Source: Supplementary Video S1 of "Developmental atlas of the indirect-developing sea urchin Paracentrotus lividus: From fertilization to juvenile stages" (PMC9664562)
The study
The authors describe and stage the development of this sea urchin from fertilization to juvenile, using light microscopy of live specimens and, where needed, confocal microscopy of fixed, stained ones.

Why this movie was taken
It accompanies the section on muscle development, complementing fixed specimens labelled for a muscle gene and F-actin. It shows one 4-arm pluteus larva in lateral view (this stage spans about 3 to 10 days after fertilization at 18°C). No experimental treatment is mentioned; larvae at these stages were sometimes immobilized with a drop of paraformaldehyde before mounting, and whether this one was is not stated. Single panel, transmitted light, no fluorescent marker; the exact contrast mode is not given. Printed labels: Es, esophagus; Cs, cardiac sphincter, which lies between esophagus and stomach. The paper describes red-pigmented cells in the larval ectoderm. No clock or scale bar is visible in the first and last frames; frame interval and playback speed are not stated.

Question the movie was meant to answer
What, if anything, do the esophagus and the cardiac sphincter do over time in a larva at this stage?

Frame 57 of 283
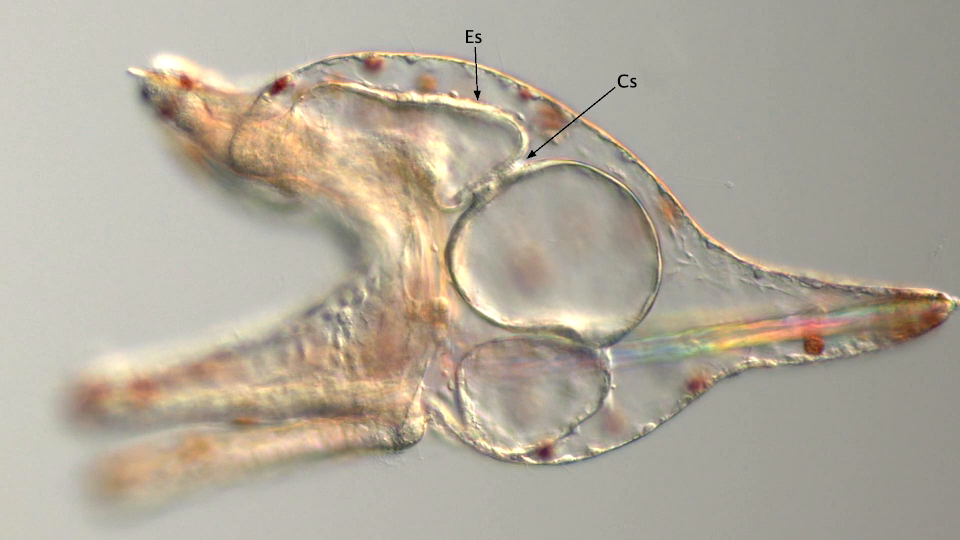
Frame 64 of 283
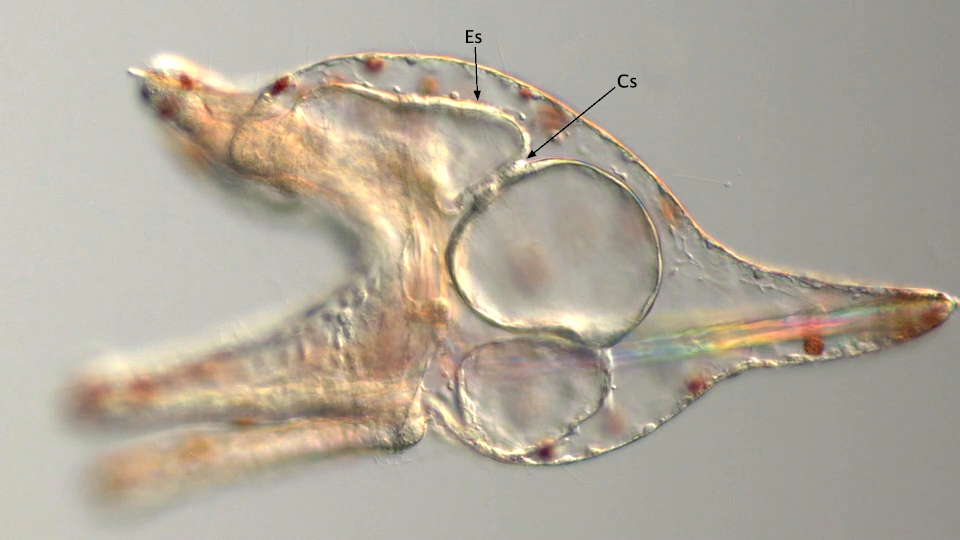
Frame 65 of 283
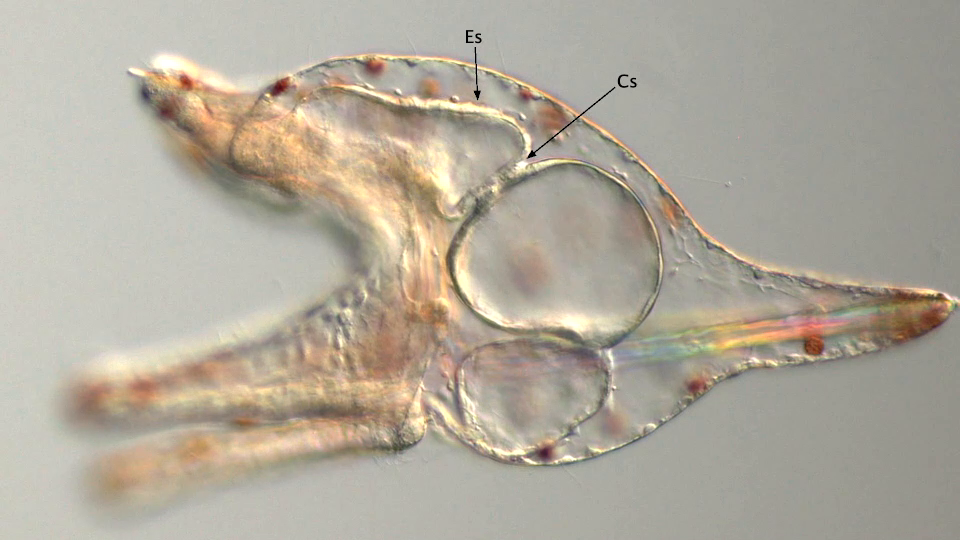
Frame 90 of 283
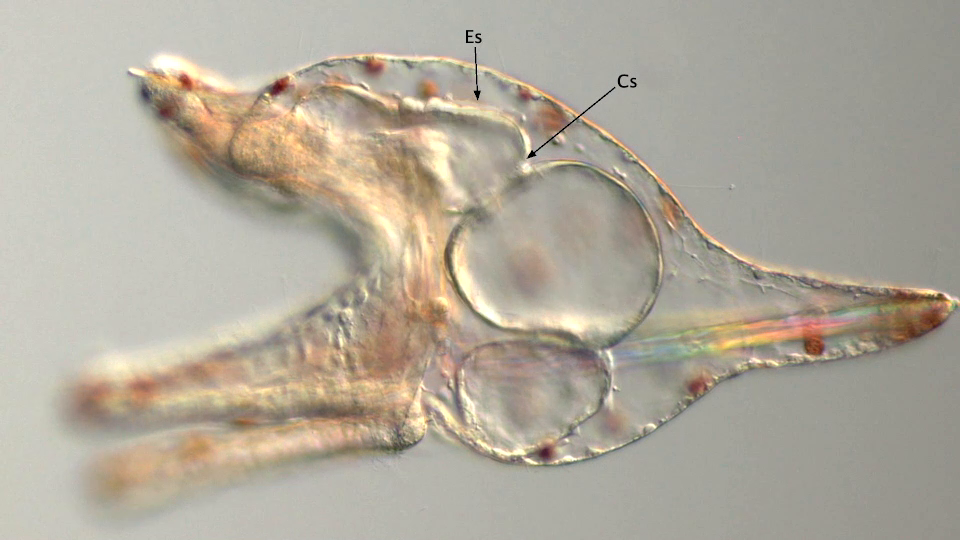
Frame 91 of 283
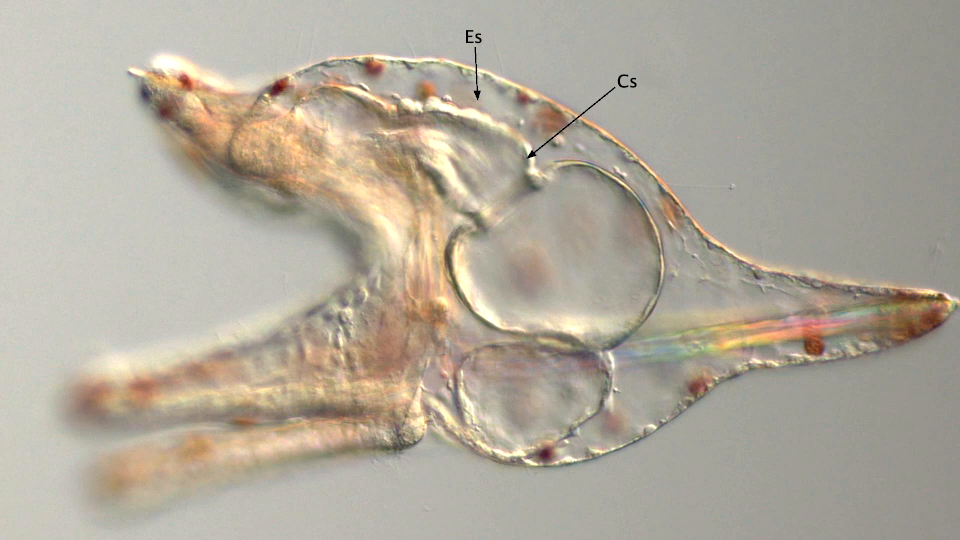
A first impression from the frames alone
The partial contraction deepens the pocket above the sphincter without opening it, whereas a full swallow erases that pocket. Seen: in the slow partial contraction (frames 64-80, replayed around 209-210) the upstream aboral wall moves inward, the oral corner beside the stomach tucks deeper, the stomach shifts slightly toward the posterior end, and the granular seal does not thin. In a full swallow (frames 4 and 91) the same corner is pulled up into a straight wall as the seal parts. The corner therefore moves in opposite directions in the two events. Inference: the upstream squeeze probably loads the lower esophagus against a shut sphincter. If so, raised pressure alone does not open the sphincter, which favours ring relaxation or pull by the lowest fibres. Caveats: there is one partial contraction, pressure is not measured, and the partial contraction is slower.

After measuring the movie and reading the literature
Larval gullet shifts once without opening its valve
In one movement filmed between two swallows of one sea urchin larva, the gullet swings towards the mouth side while the valve to the stomach stays shut; in the visible plane the gullet does not narrow, so the movie does not show a squeeze being resisted by the valve.

What could not be tested comes first: pressure, the width of the esophagus out of plane, muscle activity, and a second event. The file holds two independent swallows and one different movement in one larva. A later copy of that movement, near frames 207-220, is the same footage replayed 143 frames on.

The movement is real. From frame 63 the esophagus shifts, peaks at 70-71 and has largely recovered by 80. The pocket beside the stomach is displaced 12.5 px, while an arm tip moves 0.05 px and the stomach about 2 px. The granular seal keeps its texture (SD 17-18), whereas the same measure falls to about 7 when the sphincter opens. Most of the pocket's motion is shared with the seal, which moves 9-12 px, so the pocket gains only 0.5-3 px on it. The seal may compress slightly, by 1.5-2.5 px.

The interpretation fares worse. If an upstream squeeze loaded the lower esophagus, the upstream lumen should narrow. In the imaged plane it does not. Tracked outlines change by +0.5 to +2.7% in the lower lumen, no different from a resting stretch (+1.6 to +2.0%), and by +3.5 to +12.3% upstream, where rest gives about zero. The same measure shows upstream narrowing of 13-24% at the start of a real swallow, so it can see a squeeze. The movement resembles transport of the esophagus towards the oral side, fading out in the tissue below. The contrast of 'opposite directions' is true of the outline, but tissue cannot be followed across the abrupt opening, and the seal's oral edge then moves stomachward.

Some evidence favours contraction: the aboral wall wrinkles where a swallow begins. Simple column gaps were also mixed, and the oral boundary is partly out of focus. A ring narrowing the tube from side to side could raise pressure unseen. The movie therefore cannot say whether pressure alone fails to open the sphincter, nor favour relaxation over pull by the lowest fibres.

The source paper mentions only contraction and relaxation of these muscles; its figures 7 and 10 are static and the supplement gives a legend. The nearest paper opened counts esophageal contractions as swallows, without separate sphincter scoring in the passages read. I found no report of a non-opening movement, but older larval-feeding papers were not reachable.

Verdict: one genuine, small event; the pressure argument is not supported. Timed recordings from anterior and lateral views would decide.

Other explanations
Causes below overlap with the description above.
1) Upstream squeeze pressurises the lower esophagus against a shut sphincter (the first reader). For: pocket deepens on the stomach, stomach shifts about 2 px, aboral wall wrinkles and moves in. Against: neither outlined lumen shrinks, while the positive control shrinks 13-24% upstream. A side-to-side squeeze out of plane could still raise pressure. About 20%.
2) Oral-field or mouth movement drags the esophagus. For: displacement is oralward and graded into that tissue. Against: the paper describes the posterior dilator and lateral muscles forming only from the end of this stage; mouth not resolved. About 35%, overlapping with the best explanation.
3) Tilt or focus change. Against: arm tip, dorsal skin and stomach wall barely move, sharpness steady. Local rotation of the esophagus remains possible. About 10%.
4) Stage drift, editing or blended frames. Rejected as the cause; editing does make the event look repeated.

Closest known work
Nearest: PMC5341096 (passages read). Hemicentrotus pulcherrimus larvae swallow at least once per minute, scored by contraction of the esophagus; Troponin-I morphants rarely swallow and algae pile up in the throat. Same: esophageal contraction as the swallowing motor. Differs: no separate scoring of sphincter opening and no wall kinematics in the passages read. Left as new: one measured esophageal movement without opening. PMC11489725 and PMC8022552 (passages): neural and light control of pylorus and anus; the cardiac sphincter is only labelled or not found. PMC6209648 (passages): neuropeptide, GABA and dopamine cells near mouth and esophagus, no mechanics. PMC4175510 (not opened, title and opening only): development of circumesophageal muscle. Strathmann 1971 and Burke and Alvarez 1988, cited by the source, did not come up and were not read; they may describe such movements.

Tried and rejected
Stage drift (rejected). Frames 207-220 as a second event (rejected: replay). Frames 274-283 as another independent swallow (closest to frames 91-100, distance 3.2-7.6 against 9-10.5 between independent swallows, so probably blended reuse). Fixed-column gap detection gave mixed and failed readings and was replaced by outline tracking with resting and swallow controls. Line tracking near the stomach side of the seal at base (485,146) lost lock and was ignored.

